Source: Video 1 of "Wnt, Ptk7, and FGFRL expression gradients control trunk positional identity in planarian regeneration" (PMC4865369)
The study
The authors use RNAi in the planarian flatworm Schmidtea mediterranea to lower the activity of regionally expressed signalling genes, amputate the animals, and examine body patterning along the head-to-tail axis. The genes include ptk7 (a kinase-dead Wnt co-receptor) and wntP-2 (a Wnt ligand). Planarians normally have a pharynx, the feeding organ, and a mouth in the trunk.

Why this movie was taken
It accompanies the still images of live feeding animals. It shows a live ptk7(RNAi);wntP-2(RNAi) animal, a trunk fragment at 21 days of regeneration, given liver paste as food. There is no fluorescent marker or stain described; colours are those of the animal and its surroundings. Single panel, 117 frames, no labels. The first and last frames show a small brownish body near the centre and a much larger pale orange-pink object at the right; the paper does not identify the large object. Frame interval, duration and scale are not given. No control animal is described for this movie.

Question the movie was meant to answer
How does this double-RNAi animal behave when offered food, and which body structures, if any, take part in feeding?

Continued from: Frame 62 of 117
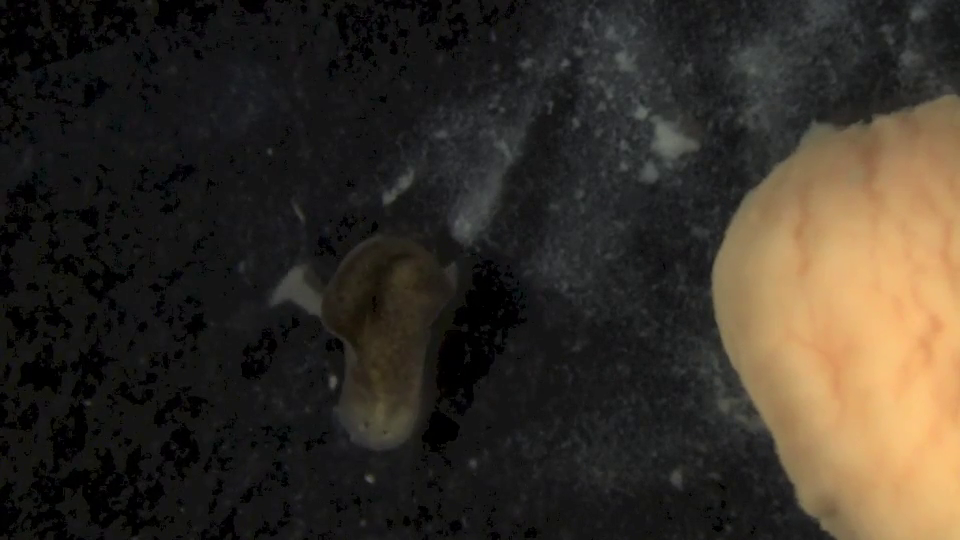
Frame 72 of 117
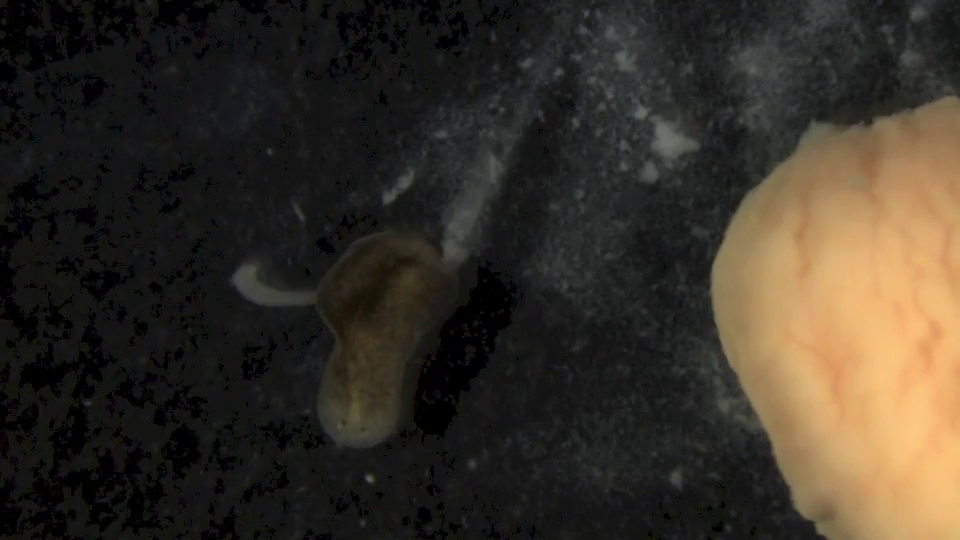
The animal now reaches out with feeding tubes on both sides, which strengthens the case for two working pharynges. The first extends steadily from a short trumpet into a long, straight tube with a flared lip, while the trunk margin moves little. Circular contraction probably thins and lengthens it. By the last frame it has arched so that its tip points tailward, probably by shortening of longitudinal muscle on the inner side of the curve.

On the opposite margin, the small point grows into a flared wedge separate from the body edge, supporting the second-pharynx reading over a fold. While a gap still separates them, the pale streak, probably liver, creeps toward this wedge by about the width of the first tube, although the liver field farther out does not move. That fits water being drawn toward the lip, though a tug on mucus binding the streak would do the same. In the last step, another jump that may hide missing time, the gap closes and the streak meets a short, pale stalk at the trunk. The second pharynx and the food have therefore come into contact, but no bolus is visible entering the body.

The head swings further toward the first pharynx's side, and the flank narrows behind it, consistent with body-wall contraction.

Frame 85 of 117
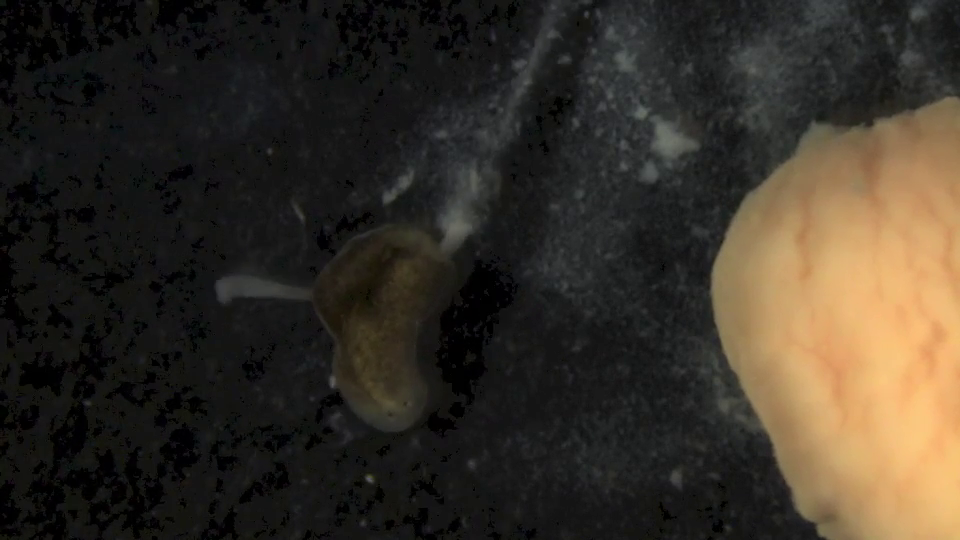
The second pharynx is now most likely engaged with the liver, while the first is still searching. A short, pale tube with a flared lip becomes distinct at the trunk margin. It meets a liver streak that condenses near the lip and draws out into a thinner trail farther away. Parts of the trail slide toward the animal around frames 79 to 82, while particles beside it stay put. Suction by pharyngeal peristalsis would draw the food in this way, but local water flow or simple tugging could too, and no bolus is seen entering the body.

The first pharynx curls into a tight hook, tip tailward, then unrolls into a straight tube with a flared lip, touching no obvious food. Longitudinal muscle on the inner side of the curl probably shortens, then relaxes. At the end its tip begins to turn headward.

The head swings back toward the second pharynx's side. As it does so, it uncovers a small pale particle beside the other flank. This lies exactly where a loose particle has lain since the first frame, so it is not a further pharynx tip.

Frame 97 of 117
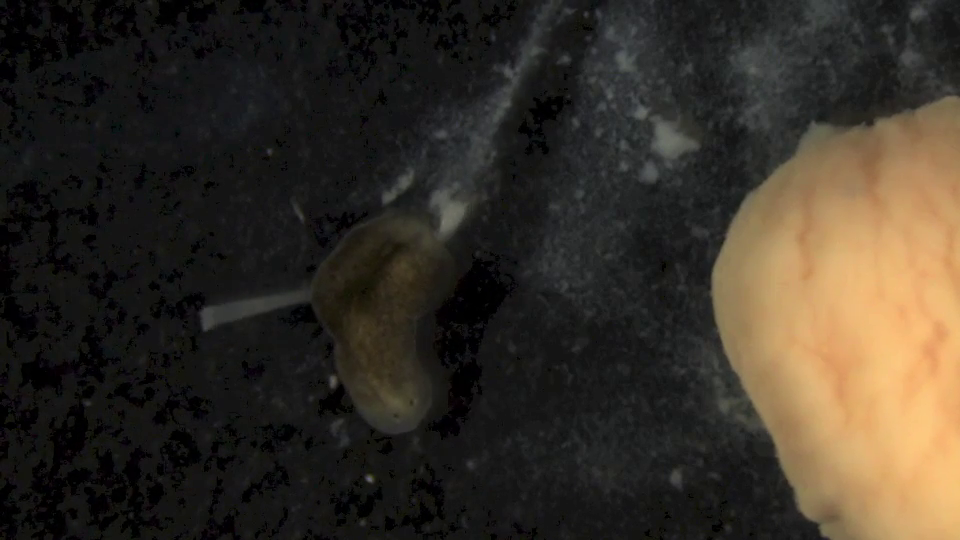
The two pharynges keep doing different jobs: the first searches open water while the second draws on the liver. The first hooks its tip headward and is then long and straight with a squared, flared lip, a change that falls on a jump at frame 87 and may not have been quick. Later it bends its outer part headward again and straightens over a few frames, ending at a slightly more headward angle. Longitudinal muscle on the inner side of the bend probably shortens and then relaxes, while circular contraction keeps the tube long. It still touches no obvious food.

At the second pharynx, the liver trail streams toward the lip: features along it move steadily inward by about one tube-width, while particles outside it stay put. The liver at the lip changes shape repeatedly and ends as a compact clump closer to the trunk. Steady inward flow is what pumping would produce, but a sticky strand being gripped and pulled could move the same way. The lip blends with the food, and no bolus is visible entering the trunk.

The head drifts slightly toward the second pharynx's side, and the loose particle beside the opposite flank stays in place as the flank moves away.

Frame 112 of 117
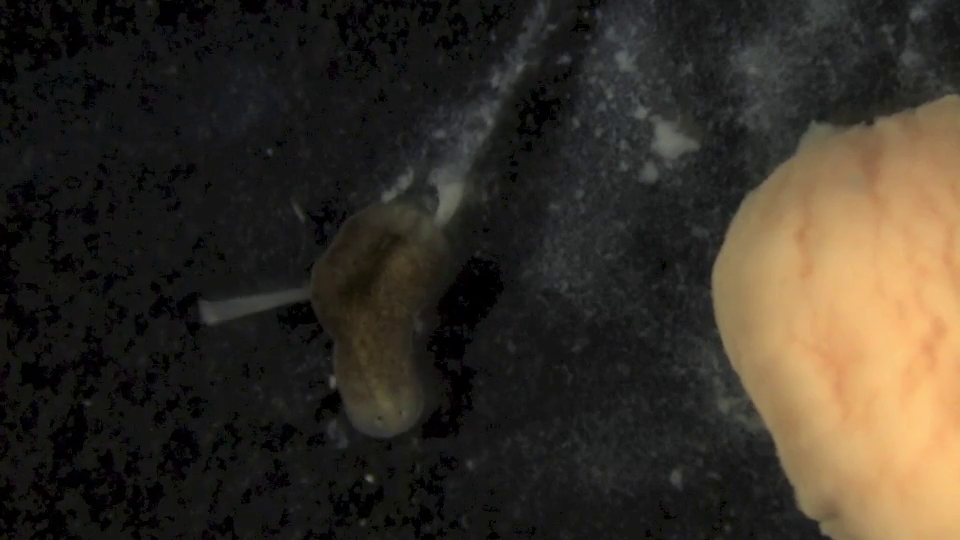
The first pharynx goes on probing in a series of reversible movements. It bends headward, and at frame 102 is straight, shorter and thicker with its lip still flared. That change falls on one of the recurring jumps, so its speed is unknown. It then re-extends over several frames, arches headward once more and straightens. One-sided longitudinal contraction probably drives the bends, shortening of longitudinal muscle all round the thickening, and circular contraction the re-extension. It still touches no obvious food.

The second pharynx stands out more clearly as a smooth tube widening from the trunk into the liver trail, which keeps moving toward it for part of the interval. Just inside its base, pale oval patches become distinct in the tail tissue. They could be gut branches receiving liver, but thinner or stretched tail tissue could look the same, and no bolus is seen passing inward. The tube emerges nearer the tail than the first, which fits trunk identity spreading tailward when these Wnt components are lowered.

The head swings gradually toward the first pharynx's side and the front straightens, probably through body-wall contraction. A small pale point also appears at a notch in the opposite flank and then moves with that flank, so it is attached to the animal. Mucus, a fold of body edge or the tip of another pharynx are all possible.

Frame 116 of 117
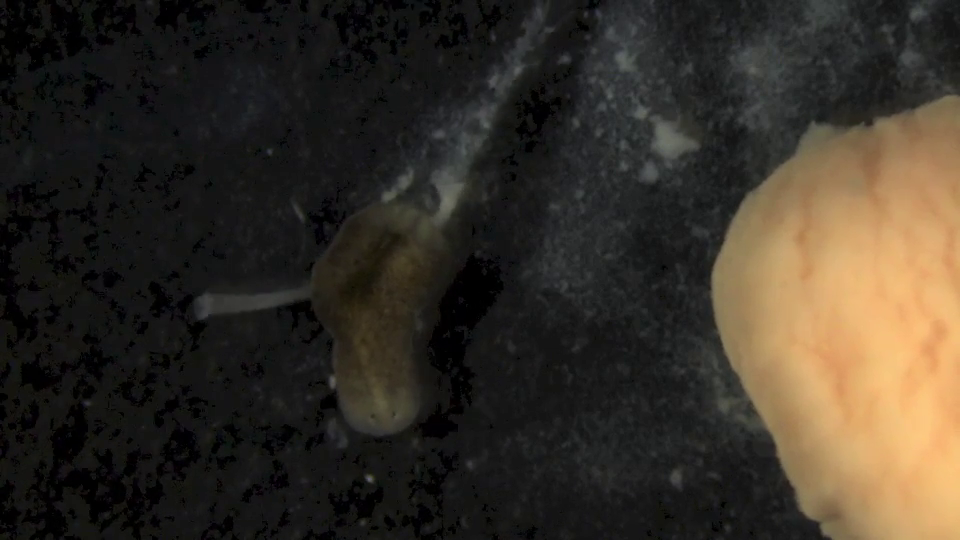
The first pharynx makes another probing stroke, this time toward the tail. It shortens a little, its outer part bends tailward, and it then straightens and re-extends to about its starting length. Longitudinal muscle on the tailward side probably shortens and then relaxes, while circular contraction restores the reach. Its strokes since frame 85 had bent headward, whereas it also curled tailward around frames 72 to 77, so this tube clearly steers both ways. Its flared lip ends narrower, perhaps through circular contraction at the rim, although a turned tip would look similar. It still touches no obvious food.

The second pharynx does not join the stroke. It stays in contact with the liver trail near the tail end, with only slight changes in its outline, and no bolus is seen passing into the trunk. The pale patches beside its base remain. This again supports two feeding organs under separate muscular control, though swallowing and separate mouths remain unproven. The head drifts only slightly toward the first pharynx's side.

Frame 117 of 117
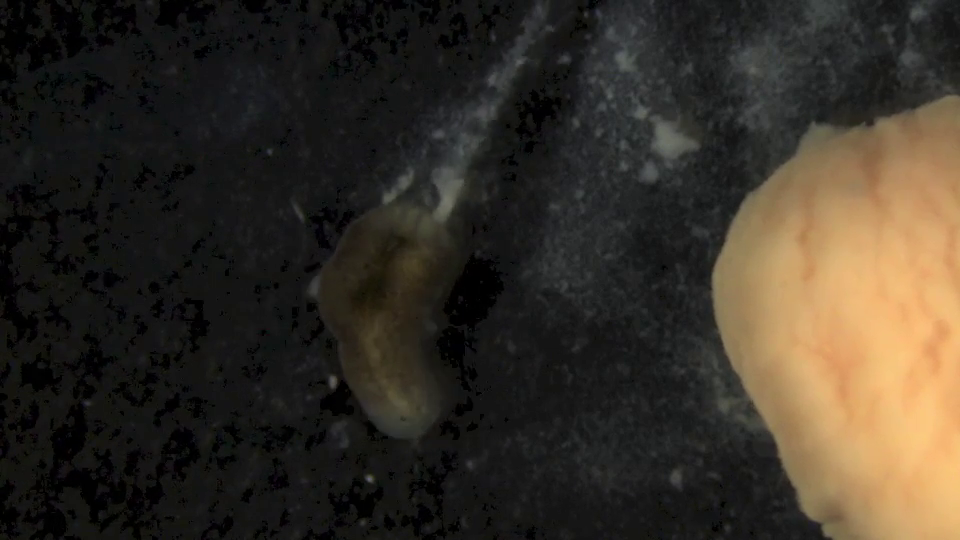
The animal has pulled in its first pharynx while the second stays on the food, strong evidence that the two can be controlled separately. The long tube is gone except for a pale stub at the flank. The trunk margin there moves slightly away from the tube, so the body did not simply cover it. Shortening of the tube's longitudinal muscle is most likely, though part could be folded underneath. The change is far larger than in the preceding frames and falls fifteen frames after the last such jump, so time is probably missing and the withdrawal may have been slow.

The second pharynx keeps its flared lip against the liver trail near the tail end. Meanwhile the head bends toward that pharynx's side and only one eye remains distinct, consistent with body-wall contraction and a slight roll. The small pale point moves with the flank on that side and now looks like a rounded nub, too small to identify.

The movie therefore supports two mobile feeding organs in this double-RNAi animal. Liver disappeared around the first early on, and later streamed toward the second, more tailward one. Passage of food into the gut and separate mouths are not shown, and without a control the link to gene loss rests on other work. In wntP-2 RNAi animals of another study, extra pharynges searched for food independently and connected to the intestine (PMC4865367).

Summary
A planarian feeds by pushing a muscular pharynx out through a ventral opening and pumping food into the gut. This regenerated fragment, with ptk7 and wntP-2 lowered, most likely uses two. The first is already extended at frame 1; a second pale tube, only a nub at frame 1, grows out at the opposite trunk margin by frame 10. The first curls through a patch of liver, which largely disappears between frames 17 and 30. It then stays curled, slowly loses exposure and is lost from view by about frame 50; the second is lost as a wedge at frame 45. Both were probably pulled in or folded beneath the trunk. The first reappears at frame 57 and visibly lengthens by frame 62, when the second begins to emerge again. From about frame 72 the first mostly probes open water, bending both tailward and headward, while the second meets a liver trail that streams toward it and keeps contact to the end. At frame 117 only a stub of the first remains. The head swings throughout, probably through body-wall contraction. The whole animal jumps about every fifteen frames (15, 30, 45, 57, 72, 87, 102, 117; also 55), so time is probably missing there. Changes across those steps cannot be called sudden, and real times are unknown.

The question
The movie answers the question partly. The animal responds to food with prolonged, repeated pharynx activity, and two pharynges most likely take part. Frames 26 and 71 show tubes on opposite sides of one trunk; frames 57–71 show the first actively extending; frames 72–117 show the second, nearer the tail, in contact with liver. Their different movements argue against debris or passive outgrowths. Each is linked to a change in food: the patch beside the first is cleared, and the ground stays bare after the tube leaves; the trail at the second moves steadily toward its lip. Both fit ingestion, but no bolus is seen entering, and gut connection and separate mouths are hidden on the ventral side. Without a control, the movie cannot by itself attribute the extra organ to the RNAi. In another study, wntP-2 RNAi gave extra pharynges posterior to the original, which searched independently and joined the intestine (PMC4865367), so a tailward extra pharynx fits expanded trunk identity.

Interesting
1. The two pharynges act out of step: the first curls while the second stays flared (frames 17–26), and it is withdrawn while the second stays on food (frame 117). Each may have its own local motor control. I am fairly sure of the mismatch, less of the cause. Independent searching is reported for extra pharynges after wntP-2 RNAi (PMC4865367). Filming from below and silencing or cutting nerves to one pharynx would test this.

2. The first pharynx keeps probing apparently empty water while the second contacts liver (frames 85–116), after the liver patch on its own side has gone. Food contact at one tube may not stop searching by the other. I am moderately sure, since fine food could be invisible. Offering dyed liver to one tube at a time would test this and reveal ingestion.

3. Liver creeps toward the second pharynx even before contact (frames 57–71), then streams along the trail to its lip (frames 79–82 and from 87 to about 112), while particles outside the trail stay put. Pale patches become distinct in the tail beside its base from about frame 99. This suggests that the extra organ pumps food, perhaps into nearby gut branches. I have moderate confidence in suction, since a sticky strand being pulled would move the same way, and low confidence in gut filling. Tracer beads and fluorescent food followed into the gut would separate these.

